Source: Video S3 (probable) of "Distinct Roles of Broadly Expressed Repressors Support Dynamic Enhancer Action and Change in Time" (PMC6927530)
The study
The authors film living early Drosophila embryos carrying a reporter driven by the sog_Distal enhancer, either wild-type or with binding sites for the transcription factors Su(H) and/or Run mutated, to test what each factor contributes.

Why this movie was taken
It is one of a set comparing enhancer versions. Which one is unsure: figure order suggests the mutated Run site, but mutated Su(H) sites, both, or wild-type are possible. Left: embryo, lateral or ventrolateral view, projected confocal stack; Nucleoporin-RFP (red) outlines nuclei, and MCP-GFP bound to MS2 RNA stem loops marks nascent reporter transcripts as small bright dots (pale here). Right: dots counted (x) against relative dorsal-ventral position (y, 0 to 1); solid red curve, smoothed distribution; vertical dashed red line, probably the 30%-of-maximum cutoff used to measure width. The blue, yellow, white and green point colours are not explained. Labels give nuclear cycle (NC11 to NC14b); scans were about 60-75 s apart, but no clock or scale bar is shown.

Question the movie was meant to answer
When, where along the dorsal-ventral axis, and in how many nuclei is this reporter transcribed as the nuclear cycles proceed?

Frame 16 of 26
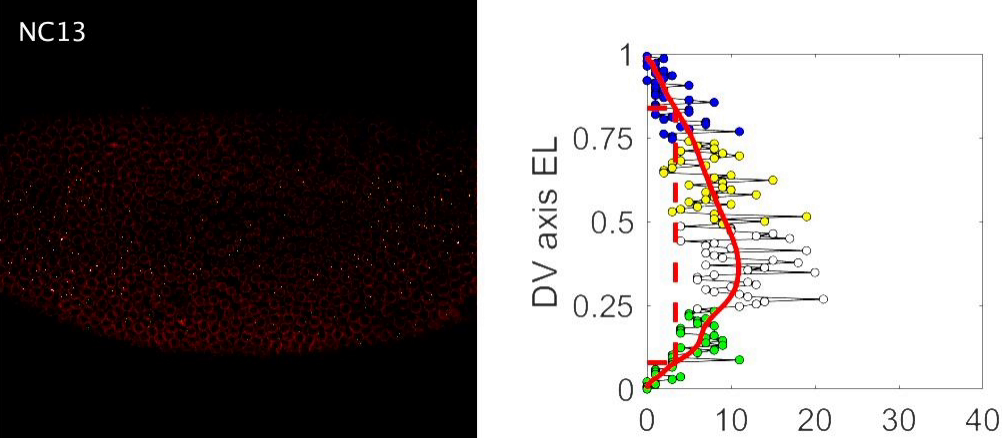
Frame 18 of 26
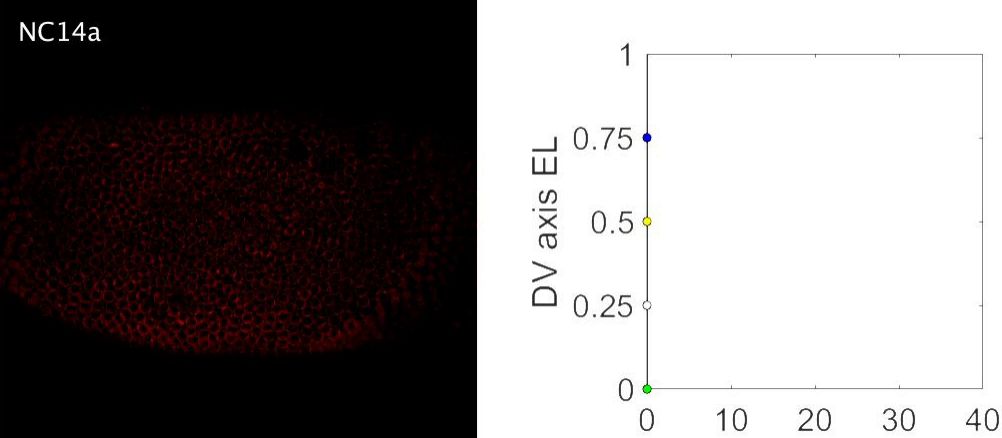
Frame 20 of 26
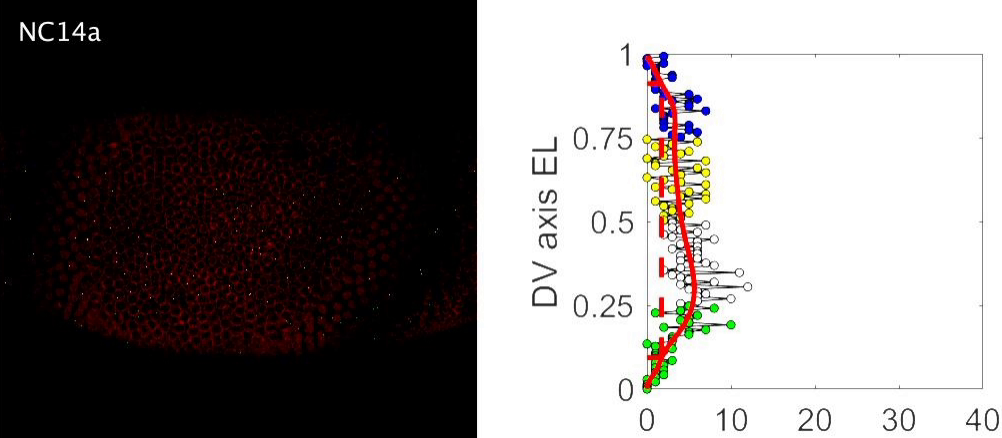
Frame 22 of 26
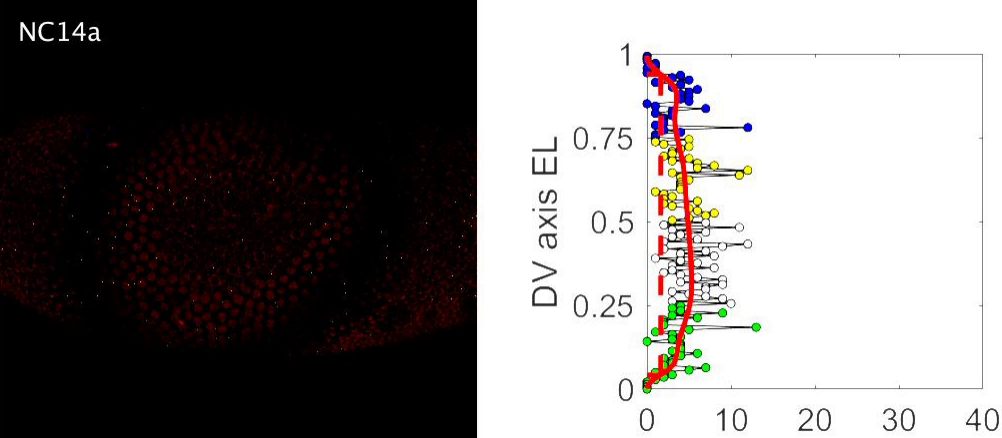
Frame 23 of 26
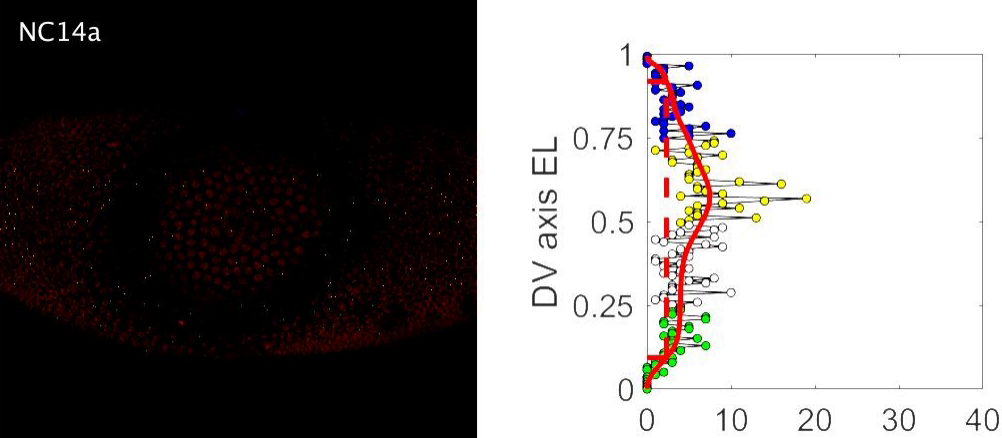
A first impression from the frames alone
Possible split of one ventrally centred domain into two flanking bands, with the valley where activity used to peak. Seen: in frames 25-26 the curve has a small ventral bump, with individual counts of about 10-12 near 0.11-0.15. The valley at 0.2-0.4 overlaps the NC11-NC13 peaks (about 0.3-0.36). Inference: if the view is ventrolateral, the early peak may mark the ventral midline, where Dorsal is highest. Snail would then carve out the mesoderm, leaving a strong near-side band and a foreshortened far-side band. On a simple circular cross-section, bands at 0.13 and 0.56 put the midline near 0.33, close to the NC13 peak. Against it: the bands would be only about 55 degrees apart, less than a mesoderm of about a fifth of the circumference implies, and the ventral bump is barely above background.

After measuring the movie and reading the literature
Apparent second band is probably a projection effect
In this one fly embryo the reporter's active zone moves up from the belly side in the last minutes, but the faint second "band" near the lower edge is not a separate peak once the curve of the embryo is allowed for, so the movie does not show a split into two stripes.

What cannot be tested comes first: no ventral midline marker or furrow is filmed, there is one embryo with two NC14b frames, and dots cannot be assigned to nuclei here. The cause of any ventral change is therefore untested.

The sog_Distal enhancer is driven by Dorsal in the lower half of the embryo and is excluded from the mesoderm by Snail. The first reader proposed that this movie catches one ventral domain splitting into a near band and a foreshortened far band.

The peak does move. It sits at EW 0.35-0.37 in late NC13 and at 0.56-0.60 in 4 of 4 frames from frame 23. Averaged over frames, EW 0.55 rises from 6.7 to 11.9, EW 0.30 falls by about 28%, and EW 0.10-0.15 does not change. The "valley" is thus mainly the foot of a growing upper band.

The second band is not established. It is a separate maximum in 1 of 2 NC14b frames, with prominence 0.3 against 12.5, and in 0 of 2 after correcting for the curved section. Per true imaged surface, shoulder dots are less dense than valley dots (41 and 50 dots, ratio 0.55, p=0.005). Shoulder and main band come largely from different AP positions, and the mid-trunk surface is partly missing.

Some results point the other way. In mid-trunk columns alone, shoulder and valley are equally dense (ratio 0.92, p=0.77) and a weak ventral peak appears in 68% of bootstraps, although it was no weaker in NC13. Frame-to-frame persistence is undecided. Most important, Figure 1D shows fixed wild-type embryos with a main band, a pale strip and a second band along the lower edge. So the proposed arrangement is real for this enhancer and can be seen in such a view; I give it 0.2 here. Figures 1E nc14c and 3C nc14b show one band for the Run-site mutant, the construct this movie probably carries.

A persistent split appears in 0 of 3 other testable movies. The Su(H) mutant has a transient ventral lobe, largely gone by NC14b, and my two corrections disagree about its NC14a frame.

The displayed dots appear to be detections painted by DV quartile, so brightness says nothing and ventral dots may be undercounted.

Figure 4D plots a matching curve, and Snail repression of sog in ventral cells is published with NC14 timing. Nothing new is established. A practical caution remains: the ventral shoulder widens the movie's own bracket to about 0.11-0.84, whereas the figure's bracket gives 38%.

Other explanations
1. Far-side lateral band seen foreshortened (first reader), about 0.2. For: fixed wild-type embryos in Figure 1D at nc14b and nc14c show a main band, a pale strip and a second dark band along the lower edge; some mutant panels (F, G at nc14b) also have a dark lower edge; a small mid-trunk ventral peak here. Against: not a peak after correction, ventral counts already the same in NC13, mid-trunk valley does not empty, no such band in Figure 1E nc14c or Figure 3C nc14b for the Run-site mutant. Geometry (midline near EW 0.17 if the section is circular and mesoderm is a fifth of the circumference) also speaks against, weakly.
2. Peak shift itself only from focus or drift, about 0.15 (separate question from the shoulder). For: mid-trunk surface is missing in frames 22-26 and no main band is measurable there. Against: the AP ends alone peak near 87 degrees in frames 25-26, and Figure 3C shows the band across the trunk.
3. Residual transcription in incompletely repressed mesodermal nuclei, about 0.1 as the chief source of the shoulder. For: counts exceed the flat 2-3 of mitotic frames. Against: persistence undecided.

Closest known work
PMC6927530 (source, opened): nearest; Figure 1D shows the two-band pattern for wild-type sog_Distal in fixed embryos and Figure 4D plots the same kind of curve for the Run-site mutant. Differs: no timed split of one domain.
PMC11993255 (passages read): live sog-MS2 in ventral view; Snail directly represses sog ventrally, sog is increasingly restricted laterally, and repression onset in NC14 is measured. Differs: endogenous sog, Dorsal optogenetics.
PMC7417190 (passages read): sog_Distal and its Run-site mutant imaged live, with a ventral domain repressed by Snail in lateral view. Differs: no split discussed in the passages read.
PMC12610212 (passages read): predicts active nuclei for sogD and its Su(H) mutant; no split in the passages read.
Esposito et al. 2016 is cited in PMC11993255; not found or opened.
Left as new: nothing established.

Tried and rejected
Dot brightness as signal: rejected, steps at quartile lines. Dot colour classes: failed, nearly all read as white. Frame-to-frame matching of shoulder dots: undecided. Frame 16 alone as the NC13 reference: dropped, because frames 15 and 17 are much lower and it overstates the valley's loss. "The far band must be hidden": downgraded after Figure 1D. Su(H) movie: correcting its plotted NC14a curve leaves a ventral lobe (prominence 1.4), while dot density per true surface shows none; the two measures disagree, so it is not a clean positive control.

